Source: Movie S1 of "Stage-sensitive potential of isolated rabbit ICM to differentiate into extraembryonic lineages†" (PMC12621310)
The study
The authors examine early cell lineages in rabbit preimplantation embryos, using embryos fertilised in vivo, time-lapse imaging, staining for lineage markers, and culture of inner cell masses isolated from blastocysts.

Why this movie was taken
It is part of the basic description of intact embryo development, before the isolation experiments. One unmanipulated rabbit embryo (Popielno breed, natural mating) was recovered at E3.0, late morula stage, and filmed in culture in a PrimoVision time-lapse system. Before culture, embryo coats were pre-digested briefly with pronase but not removed; culture was in RDH medium with 0.3% bovine serum albumin under mineral oil, at 38.5°C and 5% CO2. Single bright-field view in greyscale; no fluorescent marker. The text describes 24 h of culture for such embryos, but the frame interval and exact length of this movie are not given. There is no clock, scale bar or label, and no structures are marked in the frames.

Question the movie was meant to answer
How do the shape, size and internal organisation of an intact rabbit embryo change over time in culture?

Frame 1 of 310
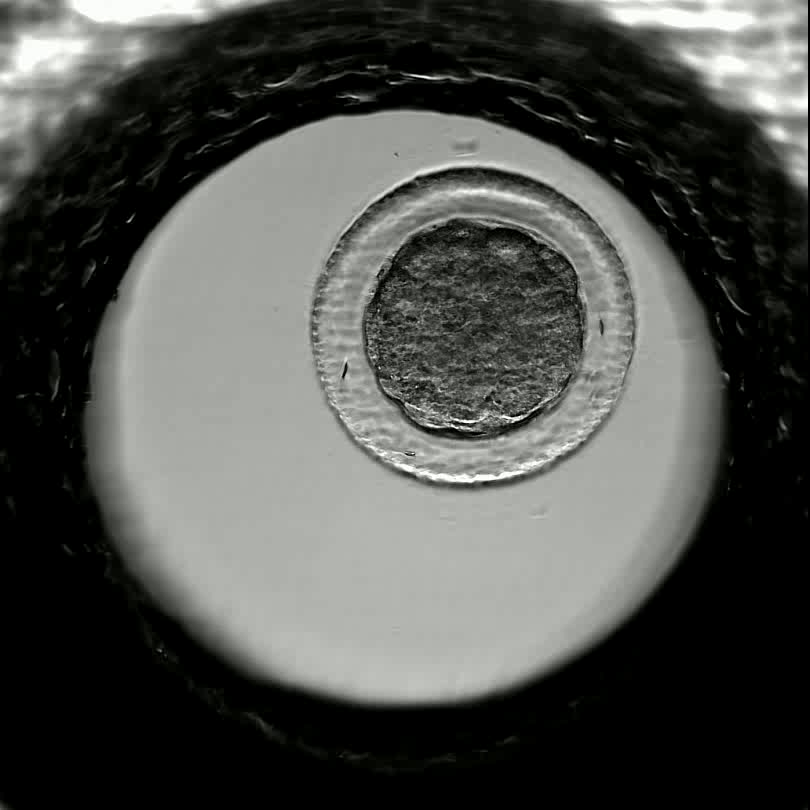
This is a rabbit embryo just before it becomes a blastocyst: a ball of blastomeres held inside an extracellular coat. In rabbits that coat normally combines the zona pellucida with mucin added by the oviduct. Here it forms a broad translucent shell, thinned to an unknown degree by pronase, and its layers cannot be separated with confidence. The small dark slivers within it are probably sperm trapped as the mucin was deposited.

In mammalian morulae generally, outer cells polarise, seal to one another with tight junctions and become trophectoderm. They then pump ions inward, water follows, and a fluid cavity opens, while enclosed cells form the inner cell mass. Rabbit blastocysts go on to expand greatly. The movie asks when and how this intact embryo changes its shape, size and internal organisation; without markers, it can show form but not cell fate.

At present the embryo is a compacted late morula. Its cells are pressed together so closely that individual borders are hard to trace, and only shallow scallops along the margin betray the outer blastomeres. The dense, granular cytoplasm scatters light throughout, with no clear blastocoel. The cell mass almost fills the space inside its coat, so cavity growth should soon press against that shell.

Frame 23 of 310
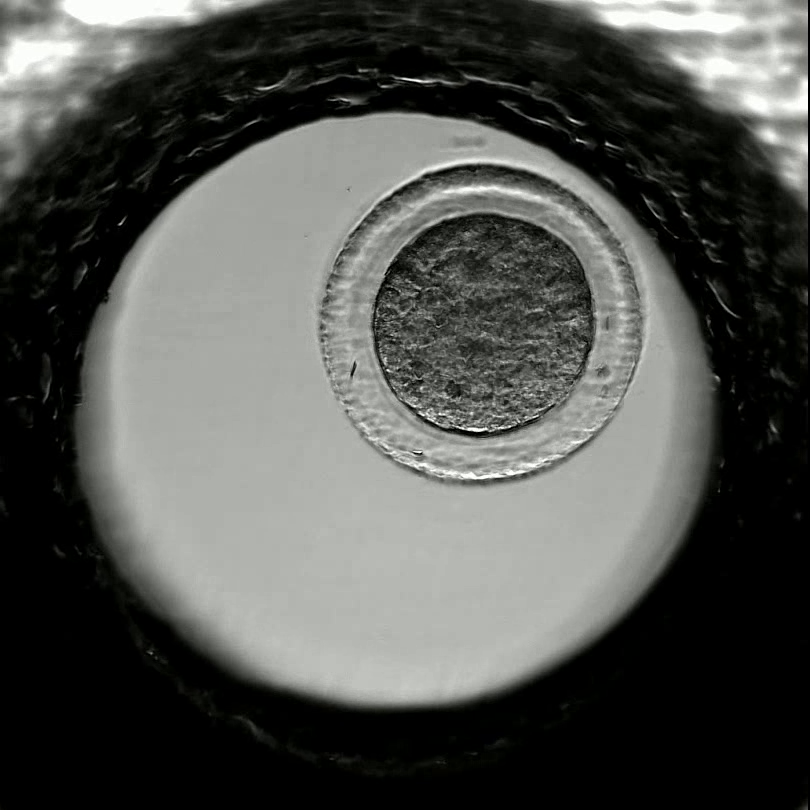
The outer blastomeres are losing their individual bulges and now form one smooth, nearly circular surface against the inner face of the coat. The shallow scallops persist early in the interval, then fade, and by its end the narrow gaps between cells and coat have closed. The coat keeps its overall diameter and the embryo gains very little, so the cells have filled the remaining space without yet stretching the shell.

Two processes could produce this. The outer cells may be flattening and tightening their contacts as they become an epithelium, or early fluid may be collecting in small spaces between cells and pressing the outer layer outward. In mammalian embryos these usually overlap, because sealed junctions allow pumped ions and water to be retained. I lean towards both acting here, but the interior remains dense and granular with no distinct blastocoel, so fluid accumulation is only a guess, and junctions cannot be seen in bright field.

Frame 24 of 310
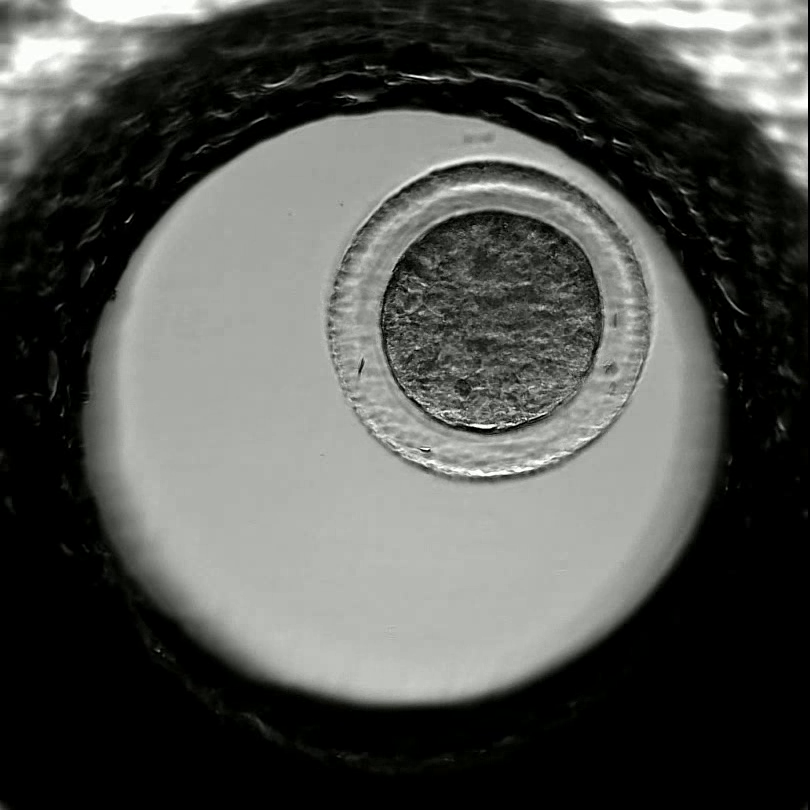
The embryo did not visibly change over this single frame step. The whole well moved together with the embryo, so the displacement comes from the stage or camera and not from the embryo moving or rolling. The cell mass and coat keep their diameters, the outer cells still lie smoothly against the inner face of the coat, and the probable trapped sperm hold their places within it.

The interior is still densely granular, with no clear blastocoel. Its texture differs slightly, but no more than small organelle movements or a slight focus shift could produce, so it is not evidence of cell rearrangement or division. The steady size tells us that any fluid the outer cells may already be retaining has not built up enough to stretch the coat. The embryo therefore remains at the smooth, pre-cavity stage, and this step does not help separate cell flattening from early hidden fluid accumulation.

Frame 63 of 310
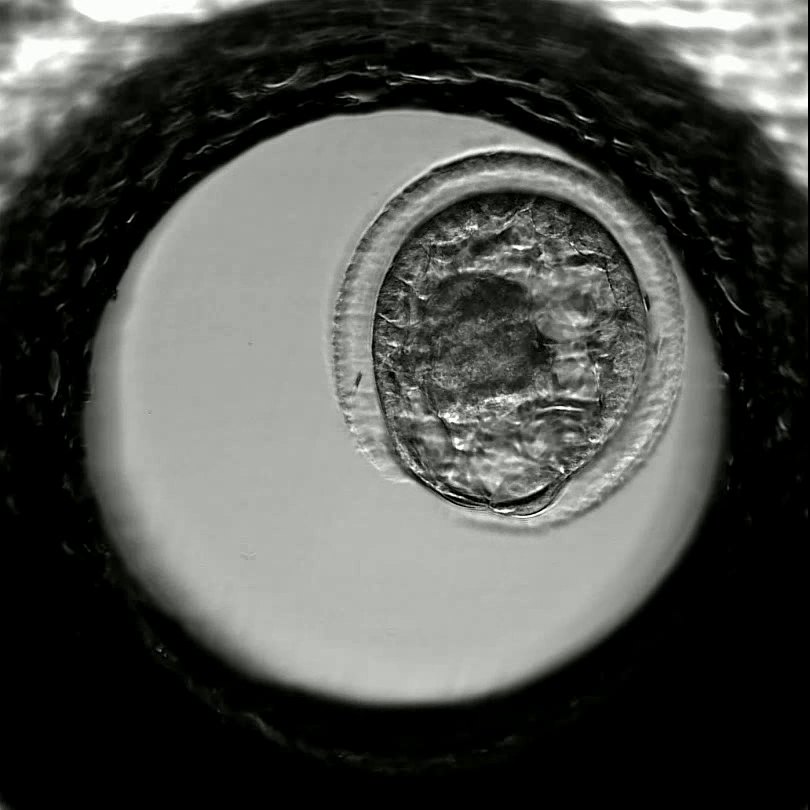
The embryo has begun cavitating and is now an early blastocyst. The change starts slowly: the cell mass widens slightly while an outer band of cells becomes distinguishable from a dense core. Clear pockets then open between the two at several places around the core, and one enlarges markedly on one side. This suggests the outer cells have sealed well enough to retain pumped fluid, probably as separate pools that then merge, though strands still cross the lucent space. The compact, off-centre core is probably the forming inner cell mass, but its identity and attachment point cannot be read in bright field.

The embryo first stretches and thins its coat fairly evenly while staying round. Late in the interval it enlarges abruptly, becomes egg-shaped and bulges at one pole, where the thick coat appears interrupted. Fluid pressure has probably pushed it through a weak spot, perhaps one left by pronase; whether a thin inner layer still covers the bulge is unclear.

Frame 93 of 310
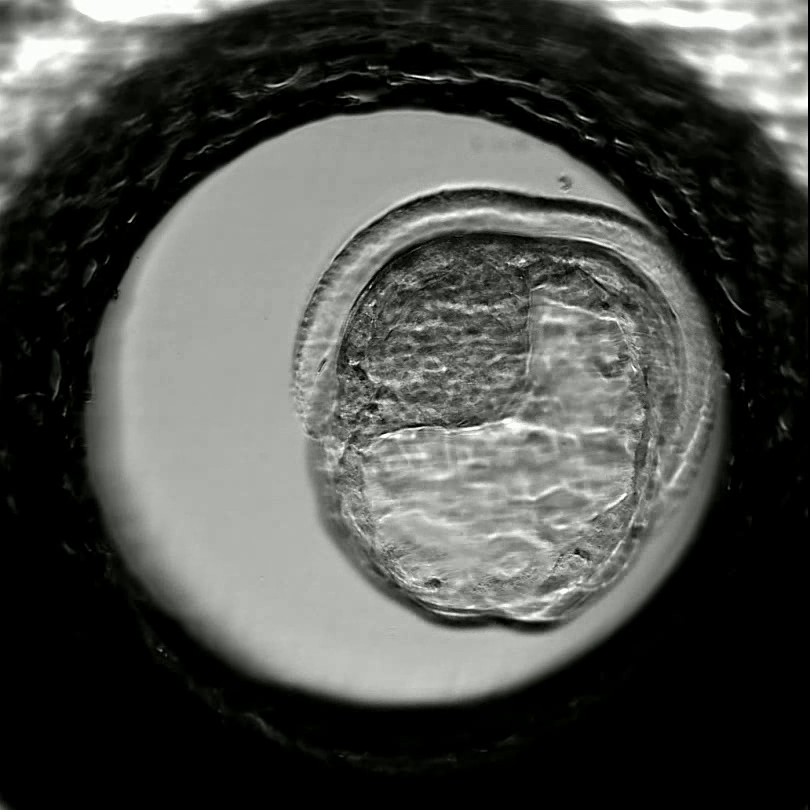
The embryo has joined its separate fluid pools into one large blastocoel, which supports the earlier guess that they would merge. The pool on the bulging side grows first; cellular bridges across the opposite flank stretch into thin partitions and are gone by the end, leaving continuous fluid around two sides of the core. Pressure probably pulls weak contacts apart, though cells may also withdraw actively.

A small pocket behind the core also closes, so the core now lies broadly against the outer layer away from the bulge, with a sharp border facing the cavity. That fits an inner cell mass settling at one pole. It looks wider and less dense, through spreading or overlap with wall cells.

The embryo lengthens through the opening while the thick coat remains as a cap, with a thin layer probably still covering the bulge. Growth is already interrupted: it shortens by about a tenth over two frames early on, and by somewhat less in a single frame step later, refilling each time. Wall cells at the bulging end round up into the cavity after each loss, as expected if tension drops through brief fluid leakage, though contraction could also do this.

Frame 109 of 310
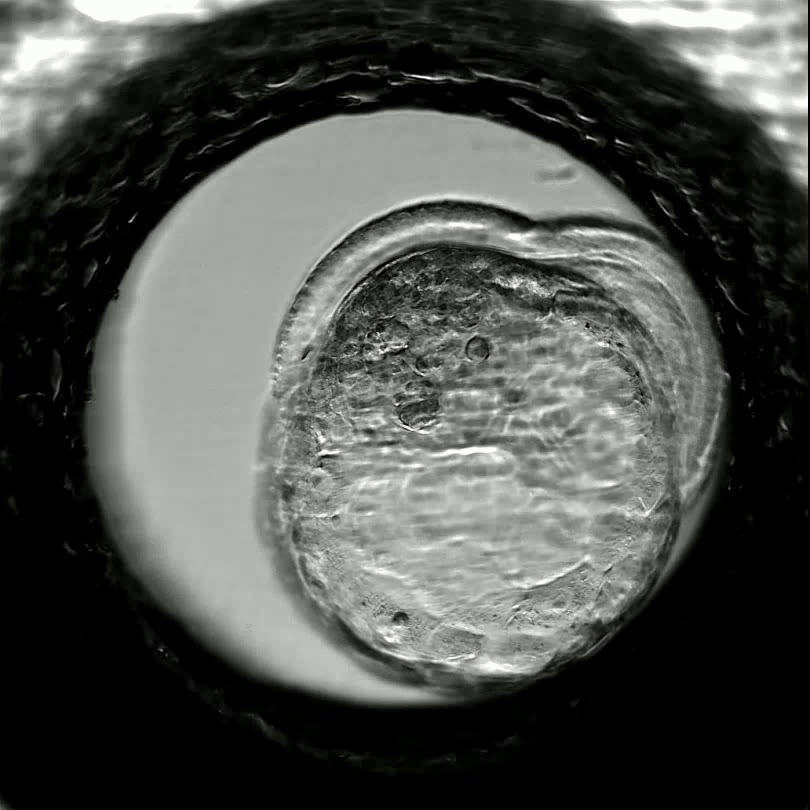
The embryo is expanding from an elongated blastocyst towards a rounder, fluid-filled vesicle, after one early loss of fluid. The dimple at its bulging pole smooths out as it swells; then, within a single frame step, it shortens by about 7% and narrows a little, probably through another brief leak or contraction. From there it enlarges without interruption, widening proportionally more than it lengthens. This fits continued fluid pumping by a trophectoderm that has sealed again. A thin rim still surrounds the exposed side, supporting the guess that an inner coat layer covers it, while the thick cap is pushed aside and folds at a new notch. Contact with the well wall may also shape the embryo.

The probable inner cell mass loses its sharp border, and its dense area shrinks to a patch against the wall beneath the cap. It may be flattening as that wall stretches, though tilting or a focal shift could contribute. Round bodies become distinct over it, one large and granular at the cavity edge by the end. They may be loosened cells, dying fragments or vacuoles; bright field cannot distinguish these, or show whether cells are leaving the mass.

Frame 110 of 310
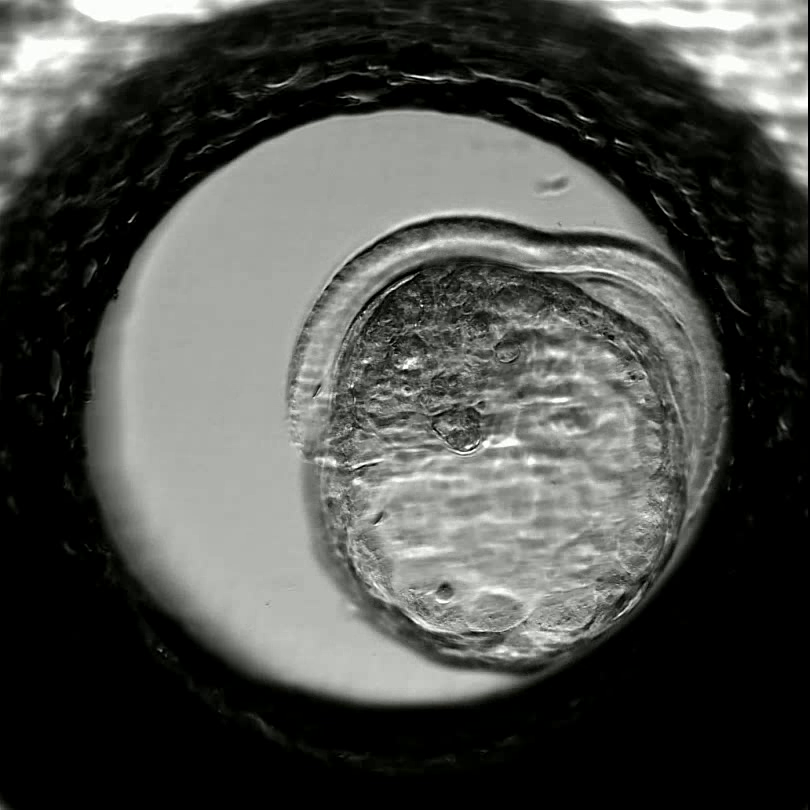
The blastocyst has partly deflated in a single frame step, interrupting its steady expansion. It narrows and shortens by nearly a tenth, roughly a quarter of its volume if its depth shrinks similarly, while the well stays the same size. The blastocoel remains open, so this is a partial contraction and not a full collapse. Fluid probably escaped through a brief opening between trophectoderm cells under tension, although cortical contraction could have driven it out; no leak site is visible. Blastocysts of other mammals show similar drops in culture and often refill.

The thin layer around the exposed side retracts with the embryo, and the notch in the thick cap becomes shallower, suggesting that the coat was stretched elastically. Wall cells away from the cap now look thicker, some doming into the cavity, as expected when tension falls. The large granular body stays at the cavity edge beside the dense mass, its outline clearer, but its identity remains uncertain.

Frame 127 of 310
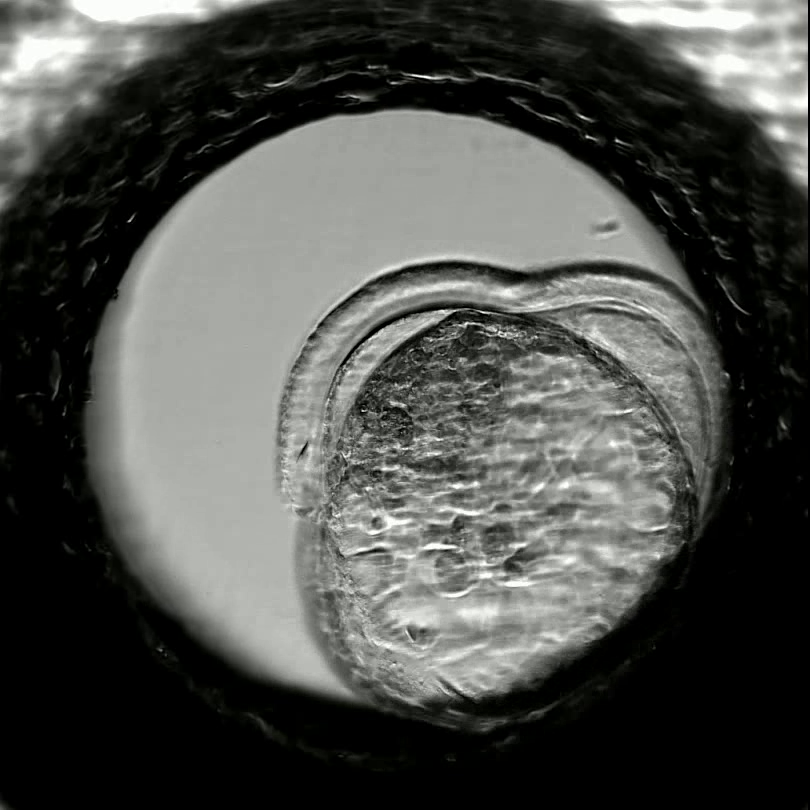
The blastocyst refills after its partial deflation, supporting the reading of a brief leak that resealed: the trophectoderm could still trap fluid. Growth is gradual. The embryo regains most of its lost width, and the cells that domed into the cavity at the far wall flatten as tension returns. Its far end now lies against the well's edge, so its length is less certain.

The embryo is also slipping out of the thick cap. A slit opens beneath one side midway and widens into a clear gap, while the cap's notch deepens. Probably swelling, the cap's elastic recoil and contact with the well together drive this hatching-like movement.

The dense mass first looks like a crescent under the cap, then lies along one flank, probably because the embryo rolled, although focus could contribute. The granular body is joined by a second, and such bodies keep changing position and appear farther into the cavity. This favours loose cells or fragments over vacuoles, but whether they left the inner cell mass remains unproven.

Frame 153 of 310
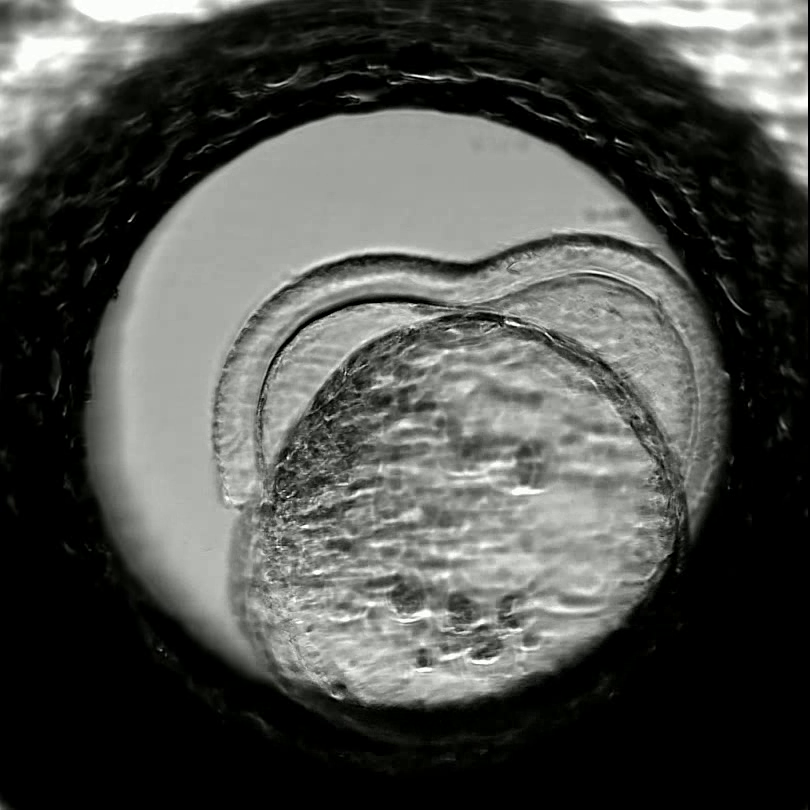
The blastocyst loses fluid in three small, abrupt steps, then expands past its earlier size, so its trophectoderm still pumps and retains fluid. Each loss takes a single frame step in the first two-thirds of the interval, draws the exposed flank in by roughly 5–8% of the embryo's width, and is followed by a partial refill. Brief leaks between trophectoderm cells, or contractions, would explain this rhythm. The embryo becomes nearly circular as it shrinks, with its wall thickened. It then grows steadily, mostly sideways because the well blocks its far end, and finishes clearly wider, with a largely smooth wall.

The thick cap is peeling away: the slit becomes a broad crescent, and the cap arches into two lobes that meet the embryo mainly at the notch. It opens even while the embryo shrinks, so swelling alone cannot explain this; elastic recoil probably contributes. A thin layer still edges the exposed side, so hatching is not complete.

The dense mass narrows to a crescent along one flank, fitting an inner cell mass flattening against the stretched wall or turning edge-on. More dark, rounded bodies appear in the cavity, shifting position and gathering mostly toward the far wall. They are probably detached cells or fragments, but their origin and viability remain unknown.

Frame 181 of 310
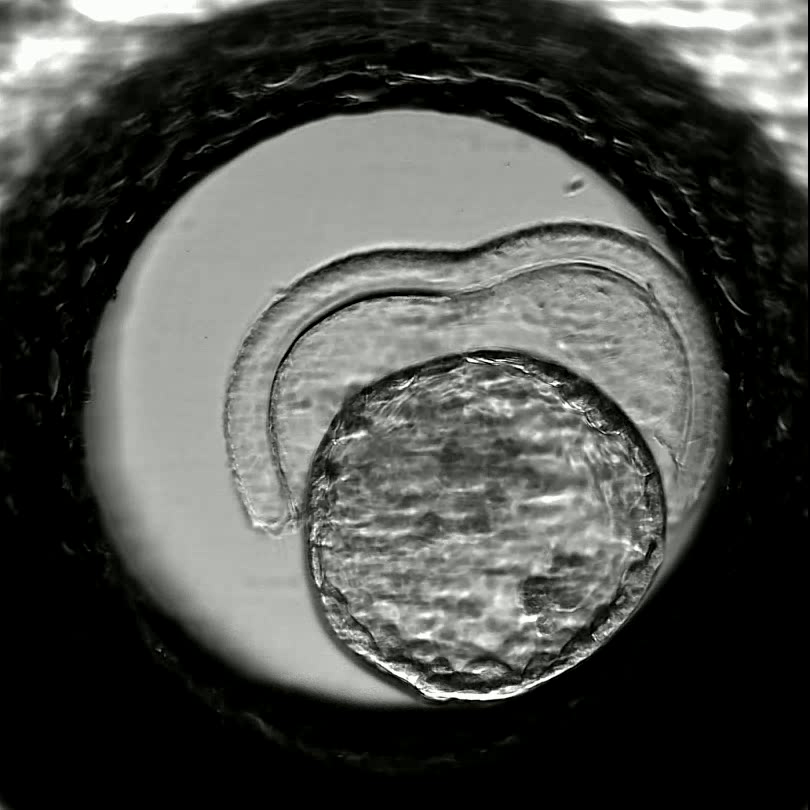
The blastocyst expands for most of the interval, with one slight dip early, then deflates in two abrupt steps, far more than before. At its widest it swells out below the cap's rim, which pinches it slightly at the waist and splays outward. It then loses about 15% of its width in one frame step, partly refills over the next four frames, and at the end loses about a quarter of its width in another single step. Altogether it is nearly a third narrower than at its peak, perhaps two-thirds smaller in volume if depth follows. Leakage between overstretched trophectoderm cells probably explains both losses, with tissue recoil expelling fluid; the refill between them shows the first leak had closed again. No rupture is visible.

As tension falls, the wall thickens and its cells dome inward around the circumference, leaving a reduced cavity. The smooth outline beyond these scallops may be the thin layer recoiled with the embryo, so complete hatching remains unproven. The embryo had already separated from the cap's notch while expanding; shrinkage widens that gap as the cap's rim recoils.

The dense crescent fades and a diffuse dark area later lies centrally, possibly inner cell mass turned face-on. Rounded bodies cluster at the far wall; one clump remains beside it after deflation, identity still uncertain.

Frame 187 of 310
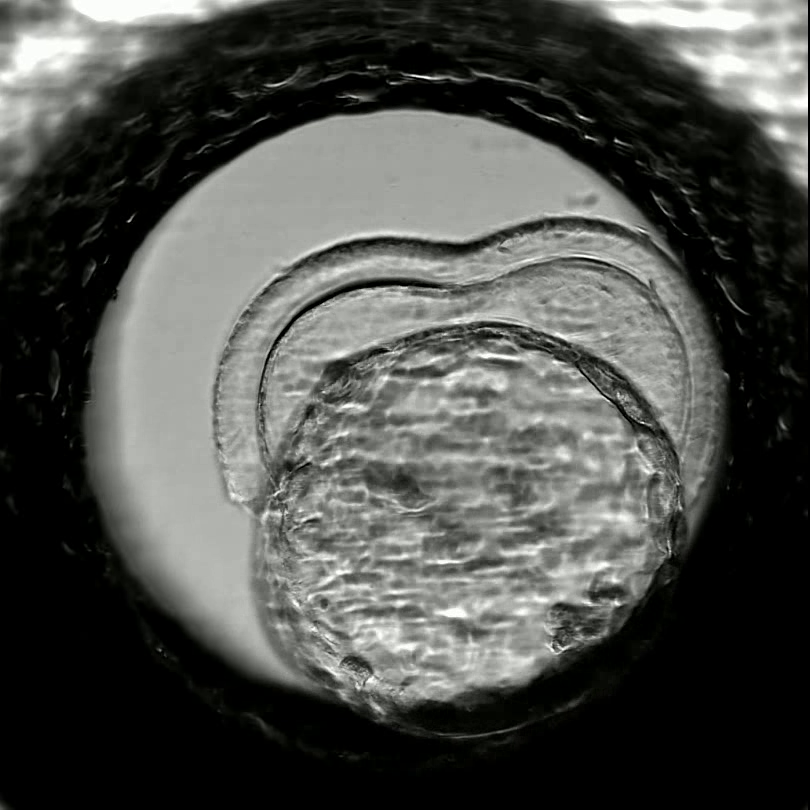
The blastocyst is refilling after its deep deflation, so the trophectoderm has resealed well enough to retain fluid and was not permanently ruptured. It grows steadily by nearly a fifth in both width and length, adding perhaps two-thirds to its volume if depth follows, but stays well below its earlier peak. Its flank advances at about the same rate per frame as in the short refill just before the deep deflation, so pumping has not visibly weakened; it also fills faster than after the first single-step drop under the cap, when the coat still enclosed more of the embryo.

The cells that domed into the cavity flatten early as tension returns. The swelling embryo narrows the gap beneath the cap and presses on its rim, which shifts outward slightly.

The diffuse central darkness breaks into small patches, making an inner cell mass seen face-on less certain. A dark thickening on the shoulder beneath the cap could be that mass seen edge-on, or material on the surface. The granular clump stays by the far wall, apparently attached or resting there, and a separate rounded body becomes distinct elsewhere along the wall.

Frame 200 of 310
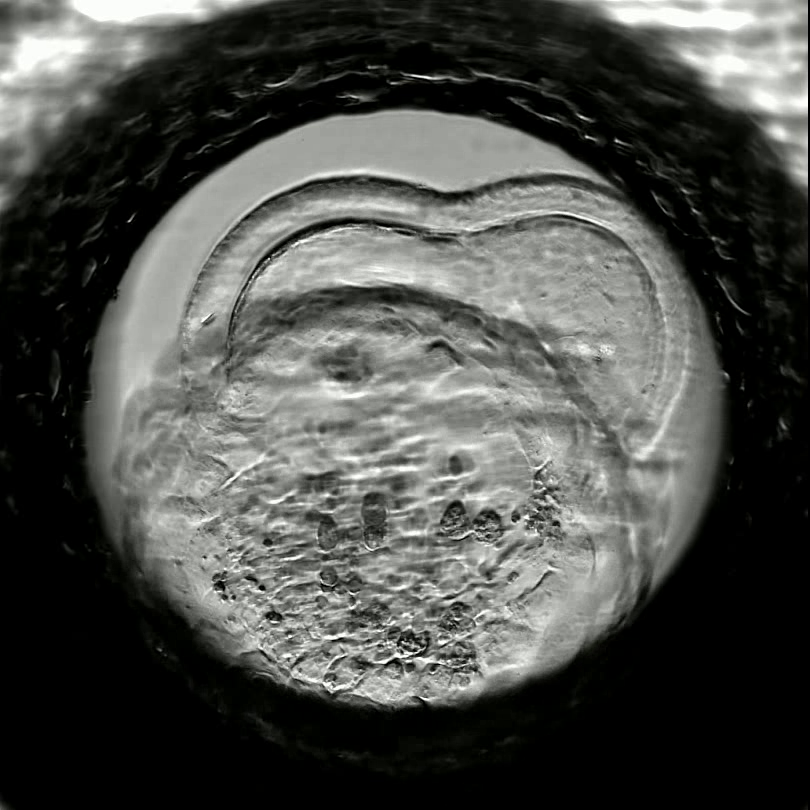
The blastocyst keeps refilling and widens by about a quarter, bringing it back to roughly its earlier peak width. Its trophectoderm therefore still pumps and holds fluid after the deep deflation. Because the well blocks its far end, the embryo spreads sideways below the cap's rim and pushes the cap ahead of it, splaying the rim without yet escaping fully. Folded translucent edges beside the rim may be the thin layer around the embryo, so complete hatching remains unproven.

Midway, the granular clump leaves the far wall's outline, and many rounded dark bodies then become distinct, several paired or clustered. The embryo probably rolled or swelled out of the earlier focal plane, as its upper margin also blurs, so these bodies need not be new. They may be loose cells or fragments resting on the lower wall.

The shoulder thickening blends into a broad dark band, and a diffuse round patch appears below it; neither can be confidently called inner cell mass.

